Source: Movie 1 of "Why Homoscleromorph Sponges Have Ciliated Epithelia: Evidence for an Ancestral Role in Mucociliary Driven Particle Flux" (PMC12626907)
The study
The authors ask what the cilia on the outer epithelium (exopinacoderm) of homoscleromorph sponges do. They film cilia on small asexual buds of the Mediterranean sponge Oscarella sp. and compare them with cilia of other invertebrates. Each cell of the bud's outer epithelium bears a single cilium.

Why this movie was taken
It is part of the basic description of ciliary beat on live buds. A bud in seawater in a coverslip-bottom dish is filmed by transmitted light on an inverted microscope with a high-speed camera. There is no fluorescent marker; contrast was enhanced afterwards. Single panel: the edge of the bud runs down the frame, with surrounding water to the right. Printed arrows and labels point out individual cilia. Sequences in the study were captured at 100 and 500 frames per second; the rate for this file and the bud stage are not stated. The printed clock reads 0.01 s in the first frame and 4.98 s in the last. Scale bar 20 µm.

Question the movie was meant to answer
Do individual cilia on the bud surface move, and if so, how, and do they differ from one another?

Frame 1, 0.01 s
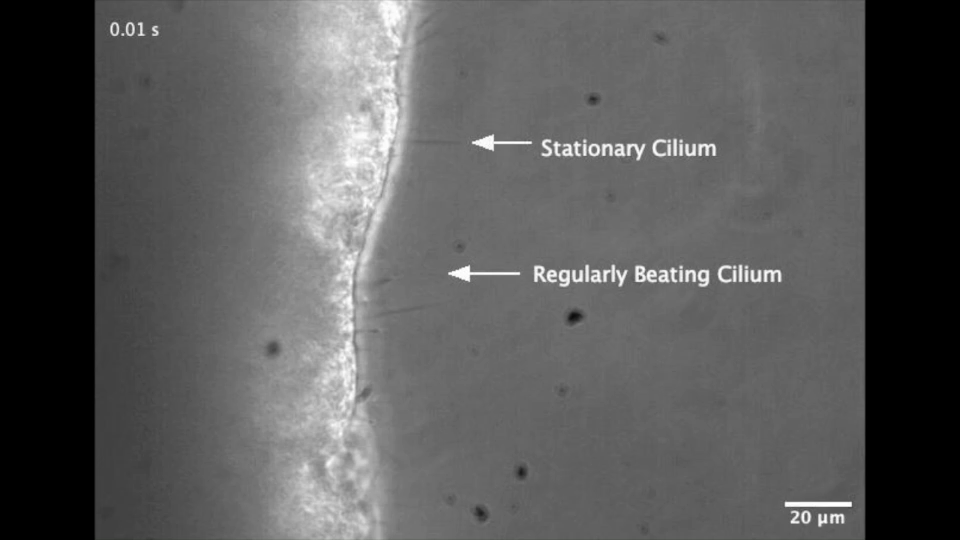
The bud's outer epithelium, the exopinacoderm, is a single layer of flattened cells, each carrying one cilium into the seawater. Here it lies in profile as the thin dark boundary over the bright, granular, light-scattering bud interior. In motile cilia generally, ATP-driven dynein arms slide the axoneme's microtubule doublets past one another, and the cell's anchoring of the shaft turns that sliding into bending waves. Inside a sponge, choanocytes use such beating to pump water through their chambers. What these outer cilia do is less settled: they might stir the boundary water, help move the bud, or sense flow, and the movie tests the first requirement, whether each one moves and in what way.

At this instant several cilia project from separate stretches of epithelium. The one labelled stationary stands nearly straight and perpendicular to the surface, reaching roughly 15–20 µm. About 45 µm along the edge, near the cilium labelled as beating, other shafts appear as slanted or short segments, probably because parts leave the focal plane, so their apparent lengths are not reliable. There the cilia arise about 6–8 µm apart, closer than their own length, so they could disturb one another's water. They share no obvious curvature. A single frame cannot show beating; the labels are the authors' reading, and the coming frames must show whether cells really differ.

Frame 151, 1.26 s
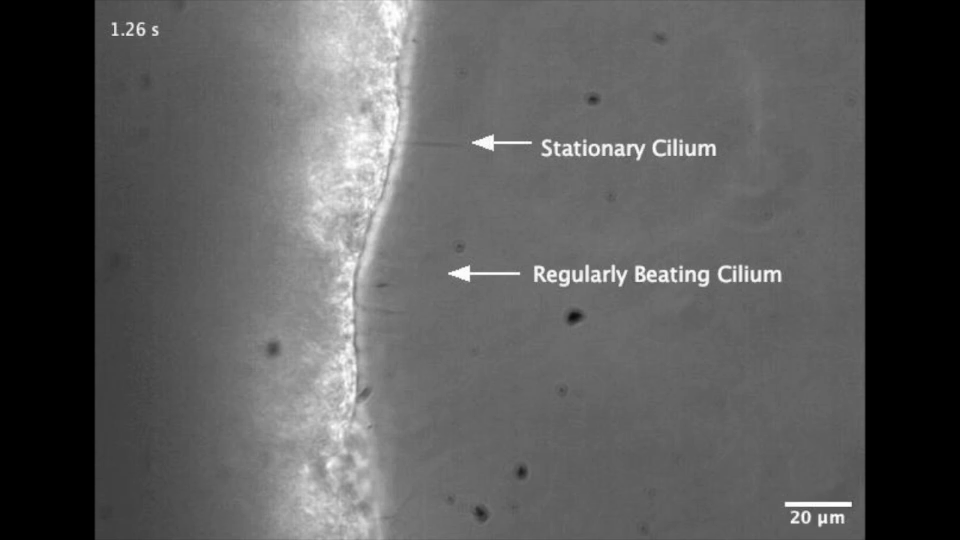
Cells of the same outer epithelium are using their cilia differently. The labelled beating cilium runs through one cycle again and again: its shaft extends as a long slanted or curved line, the part in focus shrinks to a dark spot about 9 µm above the surface, then nothing is in focus until the next extension. The spot returns at 0.54, 0.68, 0.88, 1.01 and 1.26 s, steps that fit one or two beats of about 0.12–0.14 s, so this cell beats some seven to eight times a second. The shaft probably sweeps through the focal plane rather than staying in it. Cilia farther up the edge also change posture. Between these active stretches, the stationary cilium stays straight and nearly perpendicular.

The epithelium itself holds its position to within about a micrometre, so bud movement does not explain the changes, and a repeating cycle this fast is best explained by the cilia's own dyneins. The still cilium may have dynein activity switched off, be paused, or lack motile machinery; the movie cannot separate these. Cells a few micrometres from the labelled beater extend and retract their cilia at other moments, giving no sign of synchrony.

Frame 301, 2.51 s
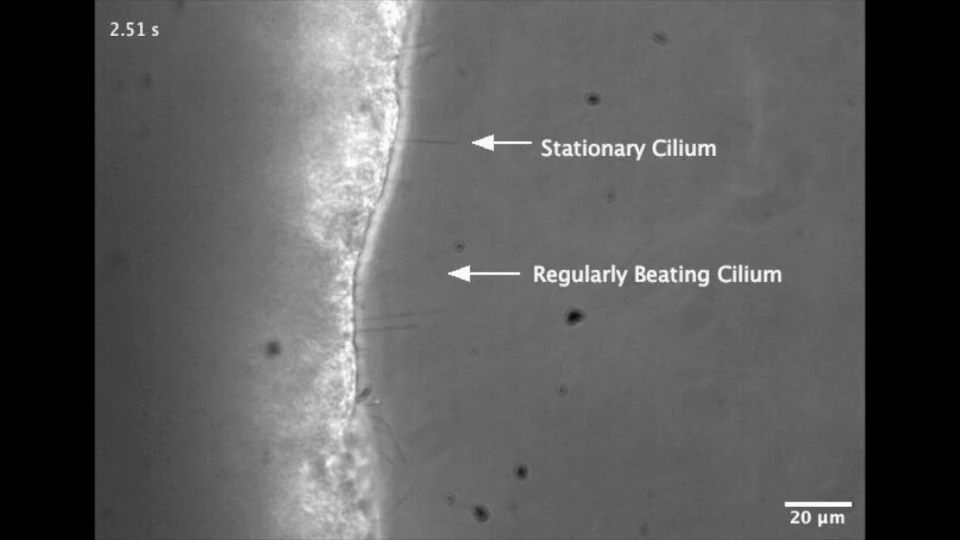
The motile cells keep their cilia beating while the stationary cilium stays inactive. That shaft remains straight and nearly perpendicular for another 1.25 s, long enough for the regular beater to complete about ten beats, so about 2.5 s in all; a pause shorter than that is now less likely, though a longer one is still possible. The active cilia stand tens of micrometres away, so the flow reaching the still shaft may be too weak to bend it visibly, or the shaft is stiff enough to resist it.

The labelled cilium keeps its rhythm, with the dark-spot phase at 1.28, 1.41, 1.52, 1.64, 1.78, 1.91, 2.04 and 2.14 s, or one beat in about 0.12 s. Its shape varies more than its timing: the shaft is almost straight in some beats and hooked toward the stationary cilium in others. Bending along the shaft fits dynein-driven beating better than passive tilting at the base.

Two neighbours farther from the stationary cilium stand out almost parallel at 2.51 s, reaching roughly 20–27 µm. This is not phase matching, because the nearer one cycles at about 7 beats per second with uneven gaps and the farther one at about 10. Each of these cells seems to set its own pace.

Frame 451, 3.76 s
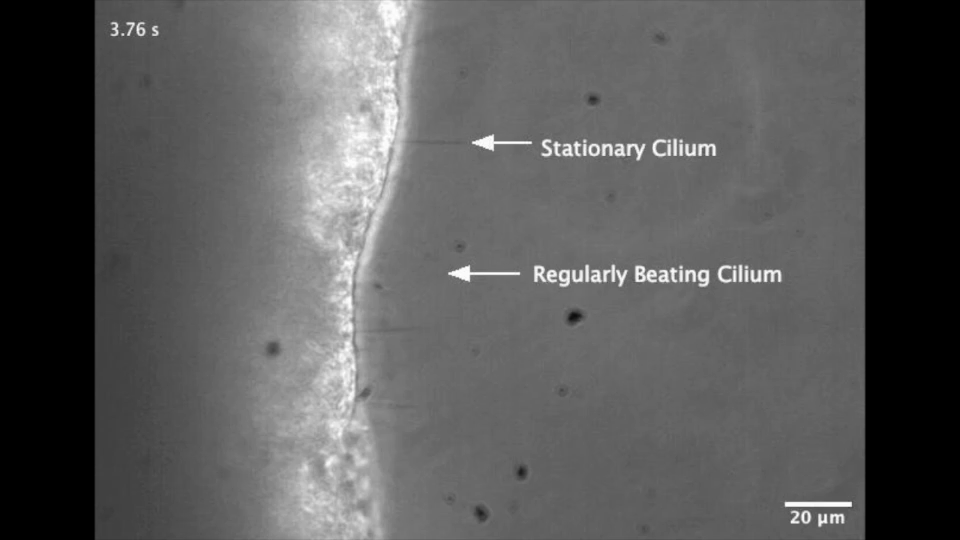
The labelled motile cilium goes on beating while the next motile cell holds its cilium out, so even active cells differ from moment to moment. The labelled shaft leaves the epithelium nearly straight with its outer half curved toward the stationary cilium at 2.71 s, shrinks in focus to a dark spot by 2.76 s, and is extended again at about 2.84, 2.98 and 3.14 s. The 0.43 s between its two clearest matching curves therefore held three beats of about 0.14 s. The curve returns at 3.43 and 3.56 s, each time opening long, shortening to a hook and ending as a spot. This fits a dynein-driven, three-dimensional bend repeated at a nearly steady rate, though its travel along the shaft is not fully resolved.

The neighbouring cilium on the side away from the stationary one, which had been beating about seven times a second, stops in an extended, slanted posture from about 2.52 to 2.70 s and again from 3.36 to 3.72 s, then resumes. Its dyneins were probably held in one state, since the labelled cilium completed two to three beats beside it during the longer hold. A third cilium nearby also kept cycling. Pausing is thus a property of the single cell, not of the local water.

The stationary cilium stays essentially straight, now for about 3.75 s, far longer than these pauses.

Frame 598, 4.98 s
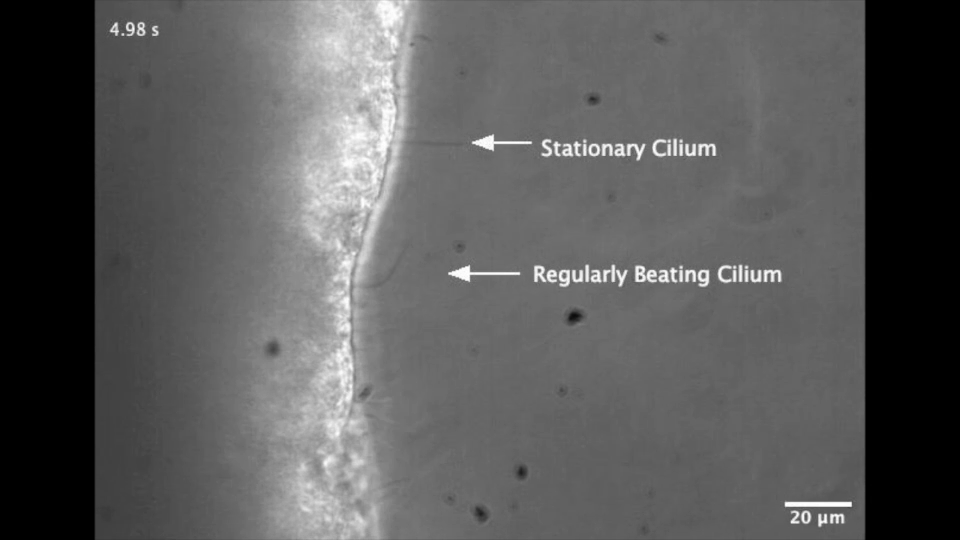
The labelled motile cilium is still beating when this run ends, at about eight beats per second, and at 4.98 s it is again in its recognisable posture: a shaft leaving the epithelium nearly straight, with its outer half curved toward the stationary cilium. It passes through strongly curved versions at 4.68 and 4.84 s, straighter extensions at 3.98, 4.11 and 4.21 s, and dark-spot phases at 4.01, 4.14, 4.38 and 4.48 s. Its timing is steadier than its shape, which supports the label. A neighbouring cell's cilium takes on a kinked, then gently wavy shape at 4.58–4.78 s, as expected if bends form along the shaft, while another nearby alternates between a long straight line and short segments. Their frequencies differ, so their phases keep sliding past one another.

The stationary cilium remains extended for the full 5 s. It rocks rapidly but stays within about 4° of its mean tilt, with no bending cycle, and the bud's own tremor does not account for this. In a freshwater sponge, non-motile cilia of the osculum likewise only vibrate in passing flow [PMC3890488], so passive rocking is likely, although the flow itself is not seen. Cells of one epithelium therefore differ in ciliary activity, but a long pause, permanent immotility and a sensory role all remain possible.

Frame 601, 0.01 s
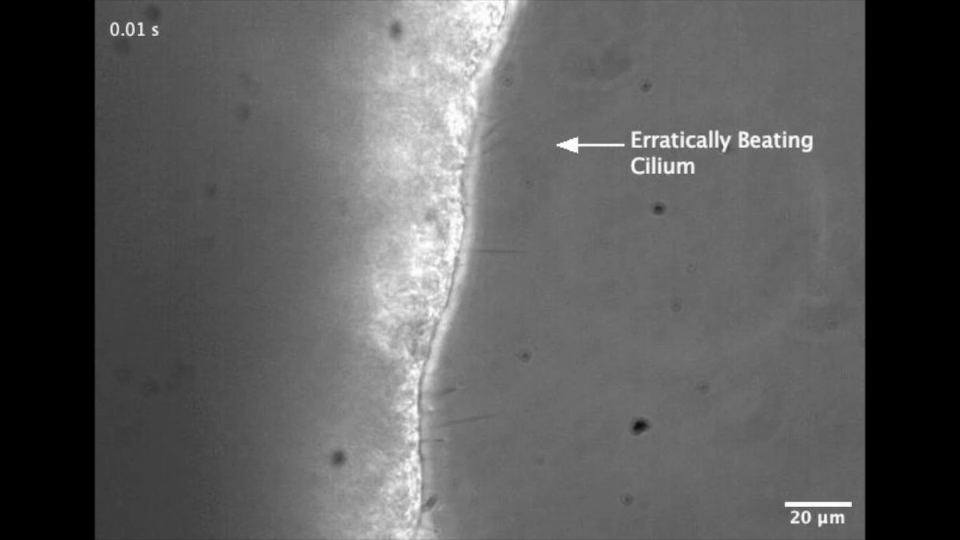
The same epithelium now comes back with attention on a third kind of behaviour, a cilium labelled as beating erratically. The clock restarts at 0.01 s, and the edge contour, the straight cilium and all surrounding particles are offset together, so this is the same 5 s re-framed, and the beating cilia repeat the postures they had at this time in the first run. The straight cilium's posture here therefore adds no observing time.

Just before the restart, the regularly beating cilium changed shape within 10–20 ms: its outer half straightened and extended, while a faint curved shaft came into focus on a neighbouring cell. Bends that change this fast suit active dynein-driven beating at about eight beats per second.

The erratic cilium lies beyond the straight one, about 30 µm from it, and appears among short, slanted segments. At least two cilia rise close together here, their bases roughly 3 µm apart, so their shafts can be mistaken for one another. If the labelled beat proves irregular, intermittent dynein activity or drag from passing flow could explain it; one frame cannot show either.

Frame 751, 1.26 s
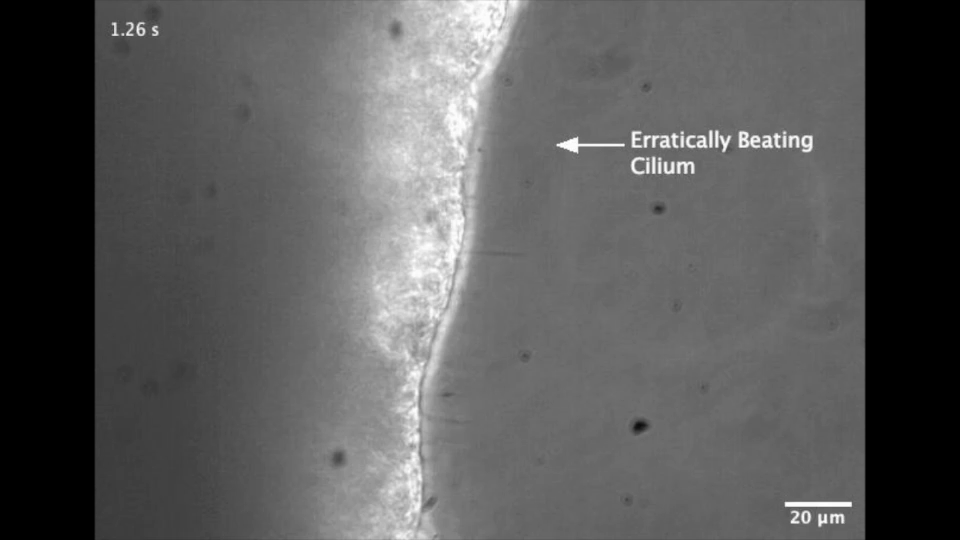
The cells opposite the label are actively bending their cilia, and at least two shafts share this spot. At 0.21 s one outer part hooks away from the stationary cilium, and a similar curve returns at 0.64 s; at 0.39 and 0.92 s two shafts stand side by side. By 0.84 s a shaft slants the other way, but it rises from the base nearer the stationary cilium, so it is probably the neighbour and does not show the labelled cilium reversing. Dark spots near the surface, probably shafts seen nearly end-on, come back at about 0.13, 0.28, 0.42, 0.56, 0.73, 0.99, 1.13 and 1.26 s, or roughly every 0.14 s. Beating at this pace continues through the whole interval, while the straight cilium only rocks slightly, so dynein-driven bending fits better than drag.

Irregularity itself is not yet shown: between them, the two cilia produce a fairly even rhythm. Beyond the stationary cilium, the regular beater's region shows a long, gently curved shaft at 0.21 s, supporting bends formed along its length.

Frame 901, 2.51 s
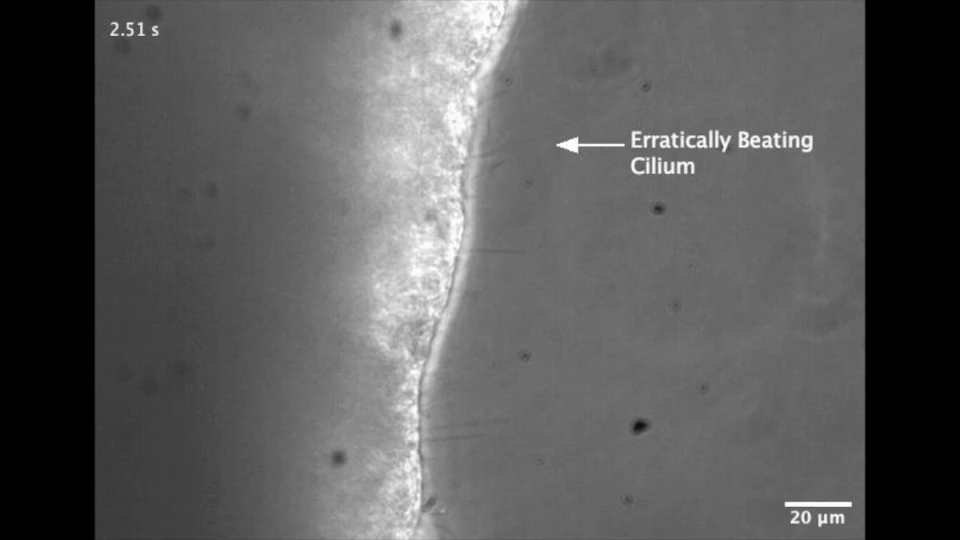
The cilium opposite the label interrupts its beat: from about 1.29 to 1.79 s its lower shaft stays out at one slant, leaning away from the stationary cilium, for the time of about four beats of the regular beater. Only its outer part keeps working, opening into a long curve at 1.36 s, closing to a hook or blunt tip at 1.41 s, and repeating at 1.53–1.58 and 1.66–1.74 s. The basal bend is therefore held while small bends continue near the tip, roughly every 0.15 s. The shaft then swings steeply toward the epithelium by 1.84 s, a dark spot follows near the surface, and a second, steeper hold lasts from about 2.09 to 2.40 s.

This is the irregularity the label names, and it lies in the beat itself. Dynein activity in the lower axoneme was probably held in one state while the outer part kept bending. A gust of flow is a poorer explanation, because during the second hold a cilium rising about 3 µm away keeps passing through lines and spots, and the straight cilium does not lean over.

The parallel shafts beyond the stationary cilium match those seen at 2.51 s in the first run, as expected for a replay of the same recording.

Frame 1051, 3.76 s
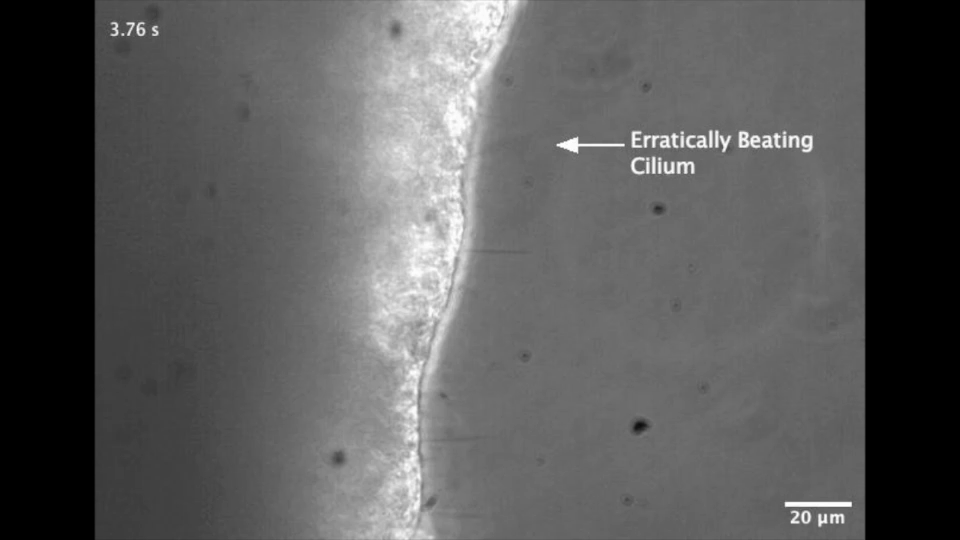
The erratic cilium mixes beating with a further hold, while a regularly beating neighbour keeps time. After curved and extended postures around 2.65–2.71 s, its shaft comes out slanted at 2.86 s and then stays in view until about 3.14 s, leaning progressively closer to the epithelium. During this third hold of nearly 0.3 s, the cilium rising a few micrometres away still alternates between a long straight line and a dark spot. The holding cell has probably kept its dyneins in one state, with a slow drift in place of a beat. From 3.2 to 3.76 s only short curves, spots and faint slants appear, so beating has probably resumed, largely out of the focal plane.

Beyond the stationary cilium, the regular beater shows its straight base and curved outer half at both 2.71 and 3.14 s, three beats apart, and keeps cycling through the whole hold. The contrast is therefore in timing: one cell repeats its beat every 0.12–0.14 s or so, whereas the other stops for two or more beats at a time. Because these postures belong to the replayed recording, the straight cilium's continued stillness is not new evidence.

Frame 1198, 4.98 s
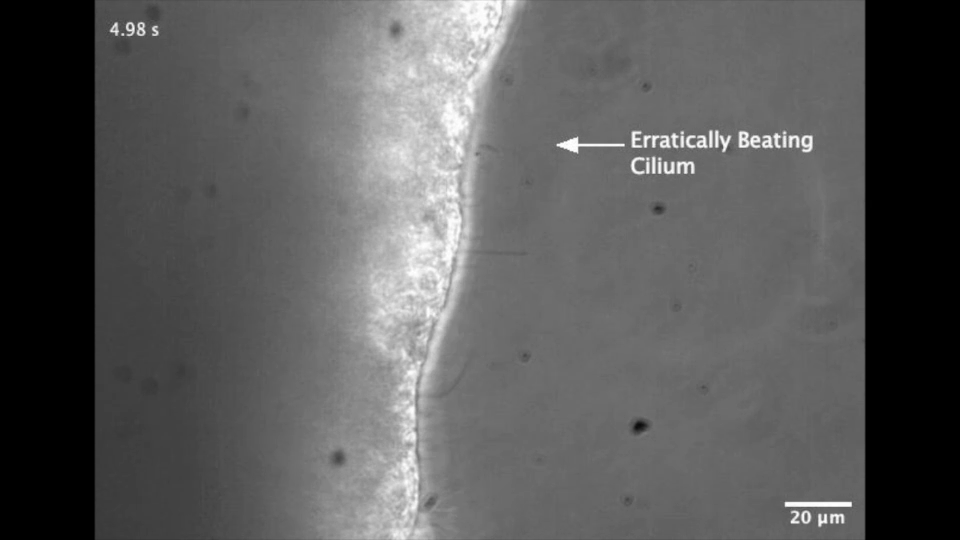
The erratic cilium's site is still active as the recording ends, and shafts there pass through different shapes rather than one recurring posture. At 3.91–3.98 s a shaft extends and curves away from the stationary cilium, and from about 4.38 to 4.46 s a segment lies steeply against the epithelium. Nothing is in focus at 4.58 s, but between 4.61 and 4.74 s a shaft comes through as a short piece, an arch and a slanted segment, so the cilium had not stopped. At 4.81 s a shaft rises from the epithelium and its outer part turns toward the stationary cilium; at 4.98 s a dark spot with a short tilted piece beyond it suggests the same. If these belong to the labelled cilium, it bends in both directions and in three dimensions, though the close neighbour could be responsible. No hold as long as half a second occurs here.

The regular beater regains its straight base and curved outer half at 4.98 s, as in the first run, while the stationary shaft stays extended. Cells of one epithelium therefore differ in ciliary activity, probably through cell-by-cell differences in dynein activity or axoneme structure. Interrupted beating is shown; its cause, and any function in flow or sensing, are not.

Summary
Cells of the bud's outer epithelium each extend one cilium into the seawater, and they use them differently. The stationary cilium stays extended and nearly straight for the whole 5 s, rocking within about 4° of its mean tilt. The regular beater, about 45 µm away, repeats its cycle every 0.12–0.14 s or so, some eight beats per second, often with a straight base and a curved outer half (2.71, 3.14 and 4.98 s). Cilia rising 6–8 µm apart beside it run at other rates, about 7 and 10 beats per second, so they hold no phase relationship. The first of these stops in an extended posture at 2.52–2.70 and 3.36–3.72 s, then resumes.

The clock then restarts, replaying the same recording in a shifted view. On the other side of the stationary cilium, about 30 µm from it, the erratic cilium beats but interrupts itself. Its lower shaft is held slanted at about 1.29–1.79, 2.09–2.40 and 2.86–3.14 s. In the longest hold its tip keeps flicking.

The epithelium moves by less than about a micrometre, so bud movement does not explain these changes. Dynein-driven bending, known from motile cilia generally, probably does. Cell-by-cell differences in dynein activity or axoneme structure could explain the variety, but the movie shows no molecules.

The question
The movie answers this largely. Some cilia move and another does not: the stationary shaft keeps its posture throughout while others beat. Motile cilia bend along the shaft, best seen at 2.71, 3.14 and 4.98 s in the regular beater.

The split between regular and erratic beating is also visible. One cilium keeps a nearly even rhythm for 5 s, and the other stops for the time of two to four beats. The boundary is not sharp, because an unlabelled neighbour of the regular beater pauses too. Two cilia overlap at the erratic site and shafts leave the focal plane, so identity is uncertain in some frames and the full three-dimensional waveform is not resolved. Five seconds cannot show whether stillness is permanent.

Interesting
The stationary cilium could be sensory, immotile or in a long pause. I am confident of its stillness here, not of the cause. The pauses seen in motile cilia lasted half a second at most, so 5 s would be an unusually long one. Non-motile cilia in the osculum of a freshwater sponge lack the central pair and probably sense flow [PMC3890488]. Longer filming, a mechanical or chemical stimulus, and electron microscopy of the same cilium for dynein arms and central pair would help separate these.

Pauses belong to single cells: neighbours a few micrometres away keep beating. In the longest one the lower shaft is held while the tip still bends, as if control differs along the axoneme. I am confident of the hold, less so of this reading. Calcium imaging or ATP and calcium manipulation during high-speed filming would test it.

The movie does not show what flow these cilia make. Specks in the water shift by less than about 0.1 µm in 5 s, less than the random motion expected of free micrometre-sized particles, so they are probably stuck to the coverslip or optics and report nothing about flow. Sparse cilia at different frequencies may still stir the boundary water. Tracking freely suspended beads, with and without a ciliary inhibitor, would test it.

